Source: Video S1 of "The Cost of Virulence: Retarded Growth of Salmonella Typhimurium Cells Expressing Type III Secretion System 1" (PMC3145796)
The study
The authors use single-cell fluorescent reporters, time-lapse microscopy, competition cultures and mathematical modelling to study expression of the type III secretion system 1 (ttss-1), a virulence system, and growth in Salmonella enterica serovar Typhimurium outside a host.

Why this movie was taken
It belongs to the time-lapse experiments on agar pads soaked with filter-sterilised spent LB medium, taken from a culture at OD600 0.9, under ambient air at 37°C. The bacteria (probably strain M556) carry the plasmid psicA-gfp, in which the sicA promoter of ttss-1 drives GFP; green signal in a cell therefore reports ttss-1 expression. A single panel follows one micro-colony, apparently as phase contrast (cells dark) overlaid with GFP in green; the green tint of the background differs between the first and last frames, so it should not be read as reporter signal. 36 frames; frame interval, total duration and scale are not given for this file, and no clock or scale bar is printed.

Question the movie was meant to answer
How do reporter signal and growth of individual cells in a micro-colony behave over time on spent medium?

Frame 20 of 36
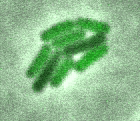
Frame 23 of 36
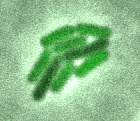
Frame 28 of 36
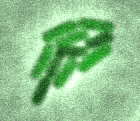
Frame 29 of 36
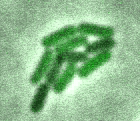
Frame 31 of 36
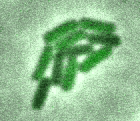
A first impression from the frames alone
Reporter signal does not climb after growth dilution stops, so GFP production probably stops too. Seen: positive cells barely elongate after about frame 19, yet their signal does not rise and later falls, by an estimated 30% from the middle of the slow phase at similar background. Established: if stable GFP were still made at the earlier rate, it should accumulate once growth no longer dilutes it. Inference: sicA promoter output or protein synthesis in general probably drops at about the time growth stops. That would fit global biosynthetic arrest or promoter shut-off better than continuing heavy investment in ttss-1. Bleaching, GFP turnover and overlay rescaling remain alternatives.

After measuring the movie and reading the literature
Reporter stops accumulating when positive cells nearly stop growing
In one Salmonella micro-colony, none of six cells that had switched on an invasion-gene reporter gained more signal after they nearly stopped elongating, but most of their later dimming came as one shared step that looks partly like an imaging change, so whether they stopped making the reporter is untested.

The first reader saw that reporter-positive cells do not brighten once they stop elongating, and proposed that they stop making GFP. No bleaching control, second colour or raw image exists, so that cause cannot be tested here.

The observation has two parts. The first, no further rise, holds. GFP can be recovered by subtracting red from green, and its grey values lie on one fixed ladder in every frame, so display rescaling is not involved. The six positives lengthen at 0.49 per hour over frames 16-19 and at 0.03 per hour afterwards, while negative relatives continue at 0.39. Total GFP per cell over frames 19-27 is flat in 5 of 6 and falls in 1 of 6; none rises. The same measurement shows a clear rise earlier.

The second part, the later fall, is present in 6 of 6 cells (totals end at 0.58-0.84 of their start), but it is not a gradual loss. All six drop to 0.67-0.80 between frames 26-28 and 31-33 and are nearly flat after that. A slow decline with one shared step at frame 29 fits best, and frame 30 partly rebounds. Phase noise changes at about that time. Much of the fall may therefore be imaging.

What does the plateau mean? Constant synthesis with constant loss fits poorly, and a strong drop in synthesis near frame 18 fits best. But the answer leans on an unknown loss rate: 2-18% of synthesis could remain with 3-6% loss per frame, and more at higher loss. The fit also needs a detection jump of 1.5-2.0-fold at frame 16, and the paper's Fig. S4 shows two colonies jumping together at 65-70 minutes. The apparent production before the plateau is thus unsafe. The two colonies also turn at the same clock time, so a pad-wide or imaging cause remains open. On the other side, the always-on colony accumulated signal for nearly an hour with few divisions.

The plateau and decline are already plotted in Fig. S4A. The passages found by keyword discuss onset, slow growth and rare off-switching, not production. Nearest outside work points partly the other way: in batch culture a SPI-1 reporter continued after growth slowed.

Verdict: accumulation stops in these six cells at about the time they stall. That synthesis fell strongly is the likeliest reading, about even odds; that it stopped, and why, is not shown.

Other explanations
1. Continuing synthesis balanced by bleaching or other loss (about 25%). For: totals are flat, not falling, over frames 19-27 in 5 of 6 cells. Against: matching the full earlier rate needs large loss and fits worse. No control decides.
2. Detection change, illumination or focus (about 20% as the main cause of the whole pattern; likely contributor to two steps). For: colonies A and B both jump at 65-70 min; x0.82 step at frame 29 shared by all six cells with a rebound at 30; phase noise and its correlation with GFP change at about frames 26-29; the exposed tip of a negative cell also dims from 15-16 (frames 23-26) to about 10 (27-31) and 4.5 (36), though it is growing. Against: medium background does not fall after frame 19; phase edge sharpness steady and GFP in register within 1 px.
3. Display rescaling: rejected.
4. Growth dilution: rejected as main cause for the six positives (about 5% summed elongation).
5. Active GFP breakdown: untestable; the plasmid table lists only gfp.
6. ttss-1 off-switching: not shown; the paper says only two colonies decreased as expected for off-switching.
7. Pad-wide change rather than each cell's arrest: A and B turn at the same clock time despite different histories and growth slows from 0.82/h whole-colony to 0.39/h in negatives. Not excluded.

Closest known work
Nearest: PMC3145796 (source, opened: keyword passages, figures): Fig. S4A already plots the plateau and decline of this same colony. Left as new: only total (not mean) GFP, the near-stop in elongation beside it, and the finding that most of the dimming is one shared step.
PMC13308603 (opened, passages): Salmonella batch culture; a prgH (SPI-1) reporter kept producing eCFP after growth slowed, to about 10 h, although the authors conclude products accumulate mostly during growth. Same: SPI-1 reporter at growth slowdown. Different: batch, promoter, fluorophore. It speaks partly against a general stop.
PMC4138020 (opened, passages): sicA reporter in flowing spent LB; positives keep growing at 0.26 doublings/h, negatives 0.96. Production after arrest not in passages read.
PMC7909444 (opened, passages): sipB-gfp time-lapse on pads; growth resumption requires switching off.
PMC13639054 (not opened, abstract opening only): starved E. coli stop growing and reporters follow gene-specific programmes.

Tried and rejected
Screen-blend recovery of GFP left strong phase dependence; subtraction was used. Automatic lengths failed where cells touch. Negative cells as a bleaching control: they grow and pick up neighbours' glow; their summed signal is flat (1729 to 1725) while an exposed tip dims, so no clean rate. My first reading, a gradual bleaching-like fall of 2.6% per frame, was rejected: a shared step at frame 29 plus 0.9% per frame fits better. My earlier two-point estimate of 17% loss per frame is dropped in favour of the fits in a check. Background bump at frames 16-18 as the sole gain change: background returns at 19 but the cell signal does not; yet the colony-total fit still needs a lasting detection step at 16, so this remains unresolved.

